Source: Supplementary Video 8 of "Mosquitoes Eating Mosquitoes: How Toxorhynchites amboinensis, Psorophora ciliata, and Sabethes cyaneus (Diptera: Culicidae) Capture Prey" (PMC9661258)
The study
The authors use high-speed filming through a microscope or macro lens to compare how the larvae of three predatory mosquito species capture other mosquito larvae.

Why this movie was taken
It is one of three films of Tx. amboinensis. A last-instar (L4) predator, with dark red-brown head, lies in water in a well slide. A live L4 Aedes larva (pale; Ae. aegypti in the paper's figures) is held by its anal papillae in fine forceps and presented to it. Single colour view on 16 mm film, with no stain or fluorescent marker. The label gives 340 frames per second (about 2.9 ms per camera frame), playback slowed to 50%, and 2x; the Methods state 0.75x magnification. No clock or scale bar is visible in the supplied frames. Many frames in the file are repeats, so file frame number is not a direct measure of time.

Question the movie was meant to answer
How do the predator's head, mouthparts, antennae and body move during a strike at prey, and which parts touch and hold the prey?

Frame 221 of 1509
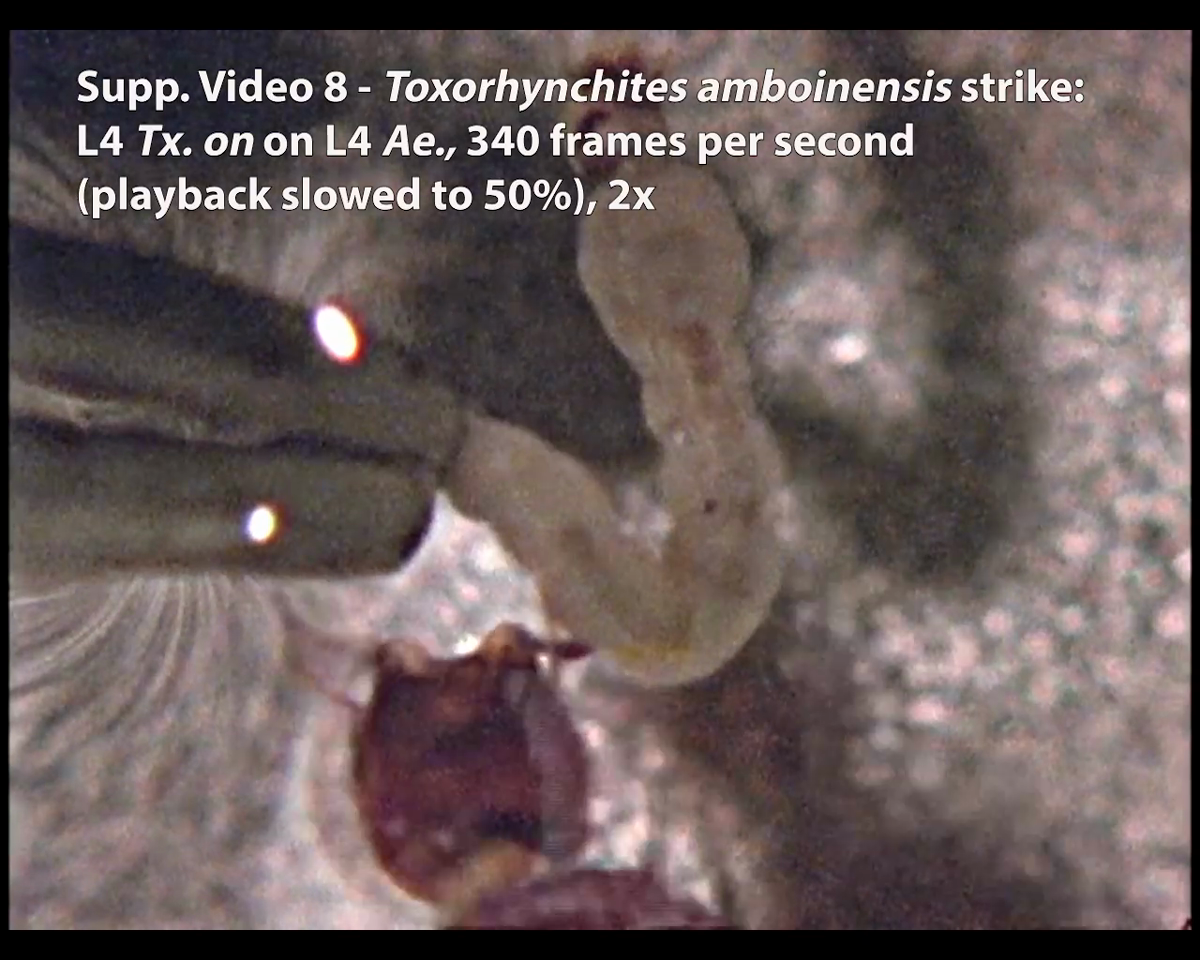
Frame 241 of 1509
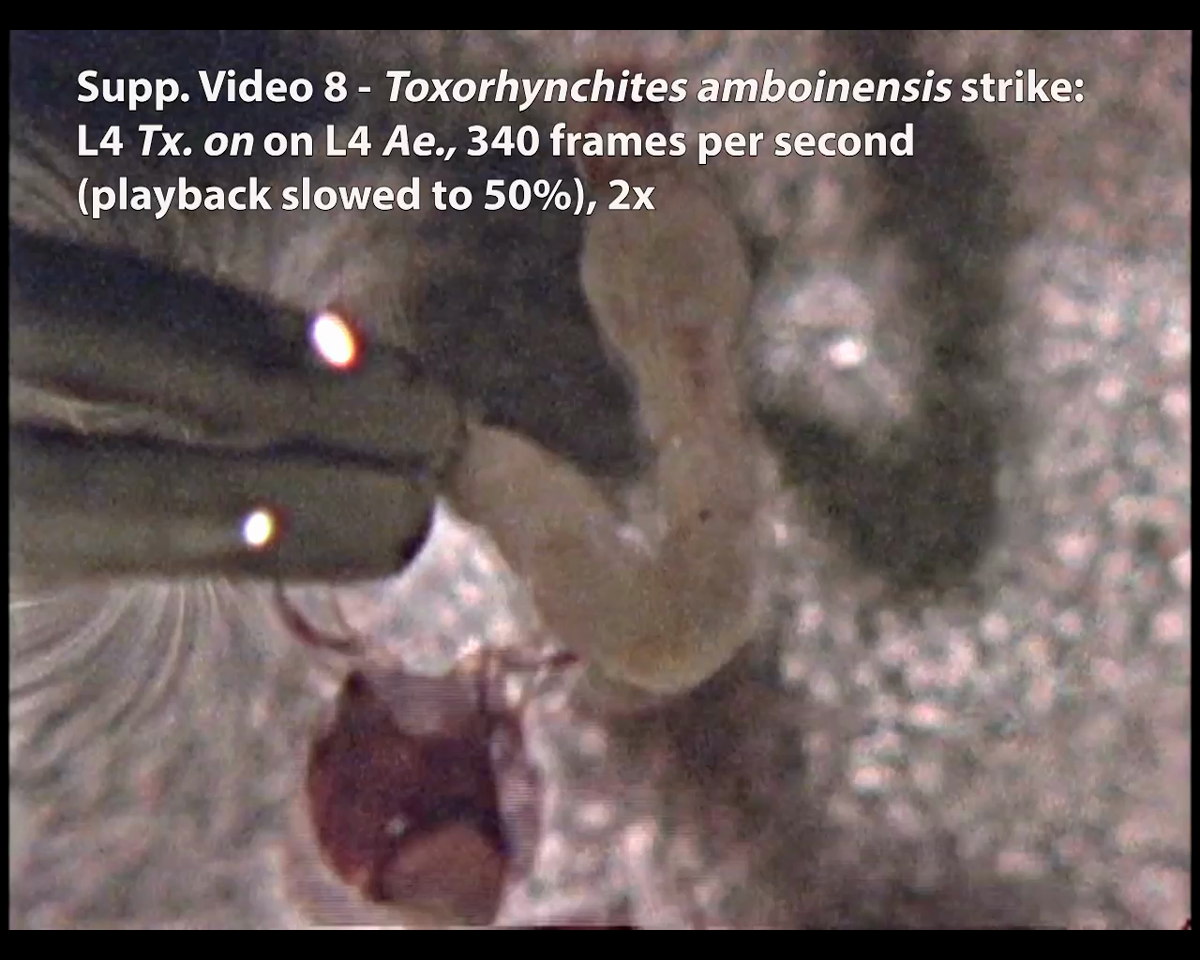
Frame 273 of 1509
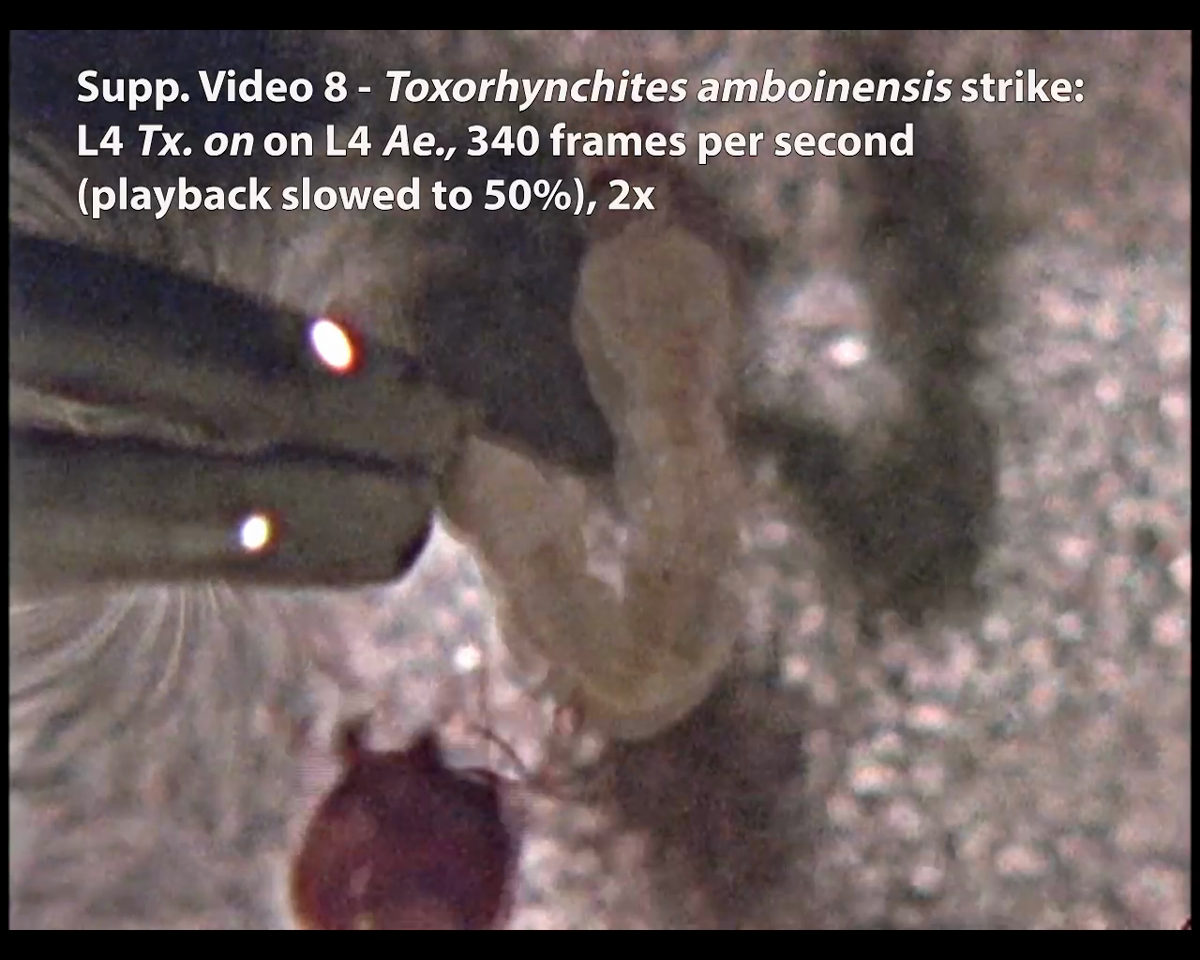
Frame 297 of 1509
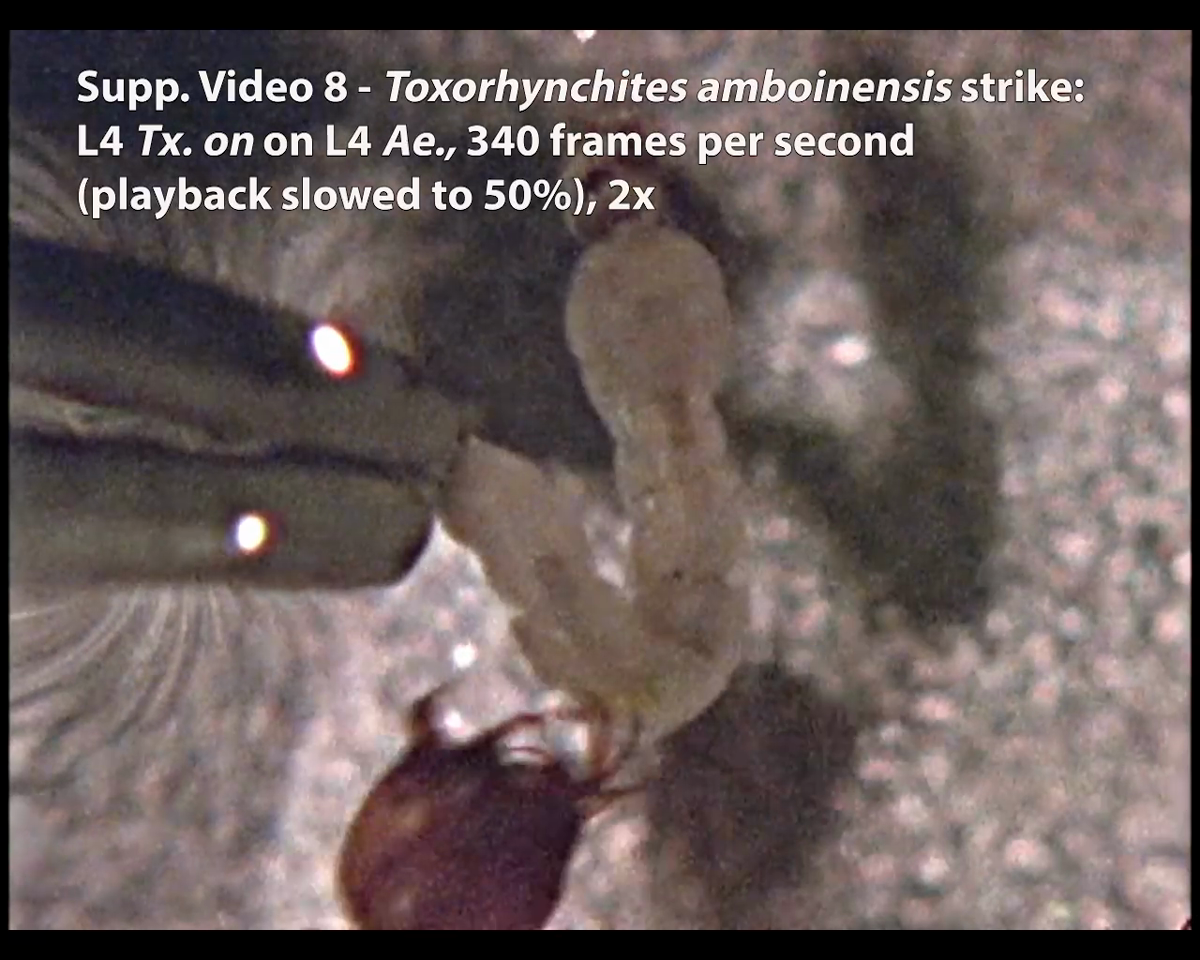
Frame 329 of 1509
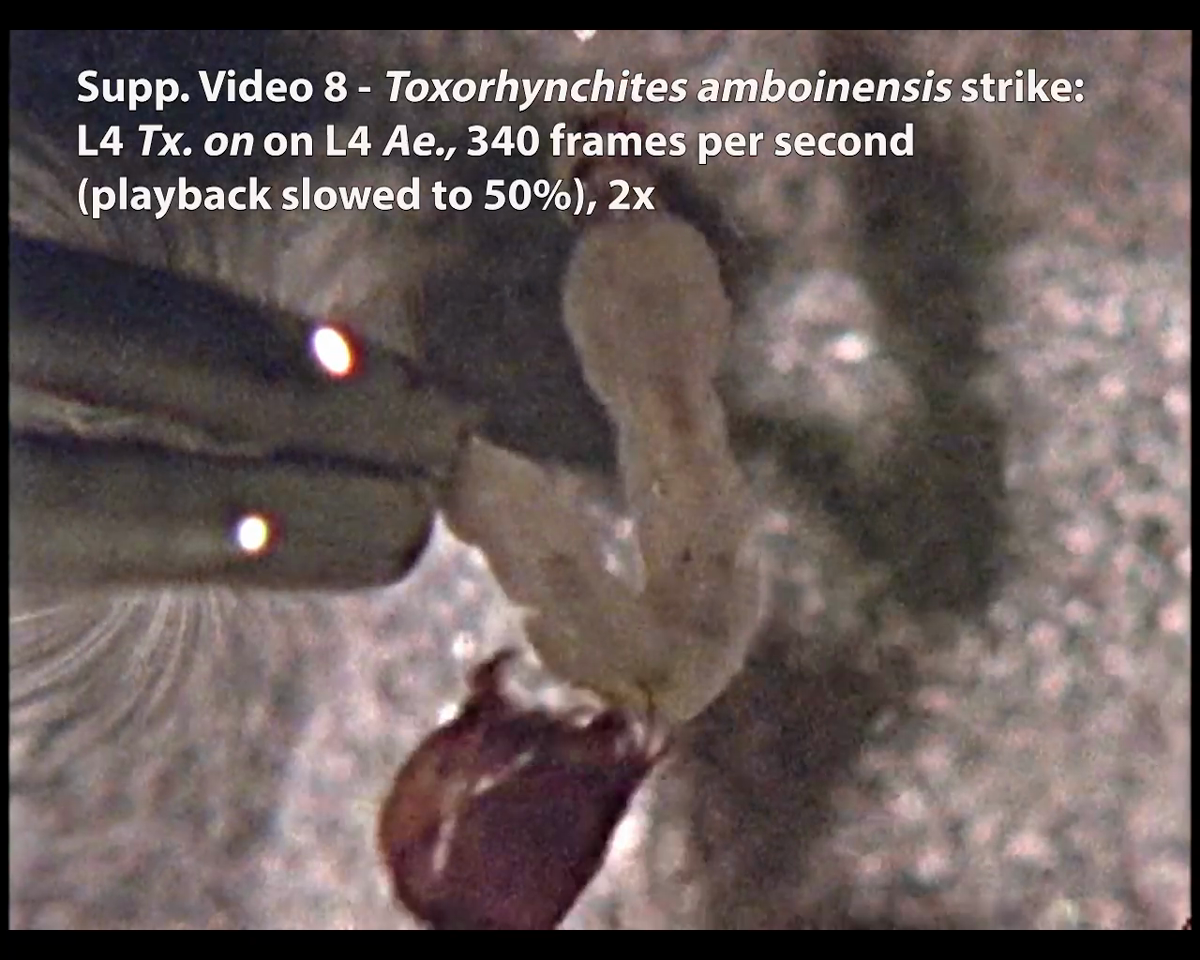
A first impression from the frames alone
Prey fold follows the retreating predator head before the lunge makes firm contact. Seen: the forceps tip barely moves, but the abdomen changes from a broad U (241-259) to a tighter V (273-302), and its fold shifts toward the predator while the head withdraws with spread filaments at the abdomen's edge. The lunge comes afterwards. Inference: the brushes may already hook and draw the prey during withdrawal, so gathering would start before the thrust. Alternatives are water drawn after the retreating head, or the prey flexing itself.

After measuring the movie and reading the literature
Prey swings toward the recoiling predator before capture
In one filmed strike, a tethered mosquito larva swung about 0.4 mm toward its predator as the predator's head jerked backward and its brushes spread, but the film cannot show whether the brushes, moving water or the prey itself caused this.

What cannot be decided comes first: separating hooking, water and flexion needs killed prey, particles or depth, none available. The local test I could run did not favour hooking: displacement was not largest beside the brushes but in the prey's front limb (+65 px against +46 near the brushes).

A Toxorhynchites strike is described in the source paper as a head thrust on an extending neck, with brushes fanning and mandibles closing on impact. In Video 8 the head first goes backward. At 205-232 the pale neck appears and the thorax leaves the field; from 232 to 280 the head front drops roughly 80-95 px while the brushes open and fan. It halts at 307, rolls toward the prey, then advances. So the reader's "withdrawal" is real, but looks like the recoil phase of the strike (inferred from the exposed neck), not a separate retreat.

In this 1 strike the prey moves too. Over two film intervals, about 6 ms, a cuticle spot moves 57 px relative to the clasp, against earlier steps of 3 px or less and one 6-7 px wobble; forceps glints move 7 px. The tail limb swings 13 degrees about the forceps; the fold closes only 8 degrees, and only in the second interval. The larva therefore swings more than it folds. When the head advances, the prey is carried back.

A mostly passive swing coupled to the recoil is my best reading, about 60%, split evenly between loose brush contact and water. Dark tips lie at the prey edge in each film frame, but no cuticle is tented, steps do not match and depth is unknown. The floor texture swings 5-9 px, oppositely left and right, suggesting a disturbed surface, yet a free-field estimate of induced flow is too small; it ignores confinement. Flexion by the live prey, about a third, fits the fast front limb and late closure, but the prey was quiet beforehand. Thorax tracking disagreed between patch sizes and is not relied on.

No other film repeats it (0 of 4). S7 draws prey back only after seizure, S6 prey was already moving, S10 prey bows away, and in S9 the predator's head overlaps the prey from the start. None reproduces the geometry, so these are not clean negatives.

The passages read report neither the recoil nor the early prey shift. Curved, toothed brushes are known and brush-first capture is credited to Linley 1990, which I could not open. The observation stands for one strike; its cause cannot be told.

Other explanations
1) Prey flexes itself, perhaps after antenna/brush contact at 190-208 (about 33%). For: alive; in the second interval the front limb moved +43 to +45 px, more than the fold (+24 to +29) beside the brushes, and the fold closed 8 deg. Against: quiet beforehand; reverses within 3 film frames just as the head reverses, although by then the head also pushes it.
2) Optical or tracking artefact: refraction, film weave, prey roll (about 7%). Floor shift up to about 9 px in the trackable patches and glint shift of 7 px cannot make 57 px, but could add a little; the prey image does roll, lowering match scores.

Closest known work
Nearest opened: PMC9661258, same movie set; brush and mandible grasp reported, pre-lunge prey motion not. What is left as new is only the description, in 1 strike, of prey swinging toward a recoiling head before the lunge. Linley 1990 (not available; known only through PMC9661258): brush-first capture, so brush gathering here would be an instance of it; whether it describes recoil or drawn prey is unchecked. PMC9626256 (opened by keyword passages): in fish, a bow wave pushes prey and suction counters it; predator-driven water is the common idea, animal and direction differ. PMC7865395 (abstract in search only): dragonfly nymph labium strike; different structure.

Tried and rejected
Forceps motion as the cause (glints 7 px, clasp 18 px, against 72 px total). Film weave (floor sides move oppositely). A purely local fold bend (front limb moves more than the fold). Following one filament tip across 232-280 (identity changes, blur). Suspended particles (only floor texture found). S6 as a no-contact control: the prey head was already travelling about 16 px per film frame.

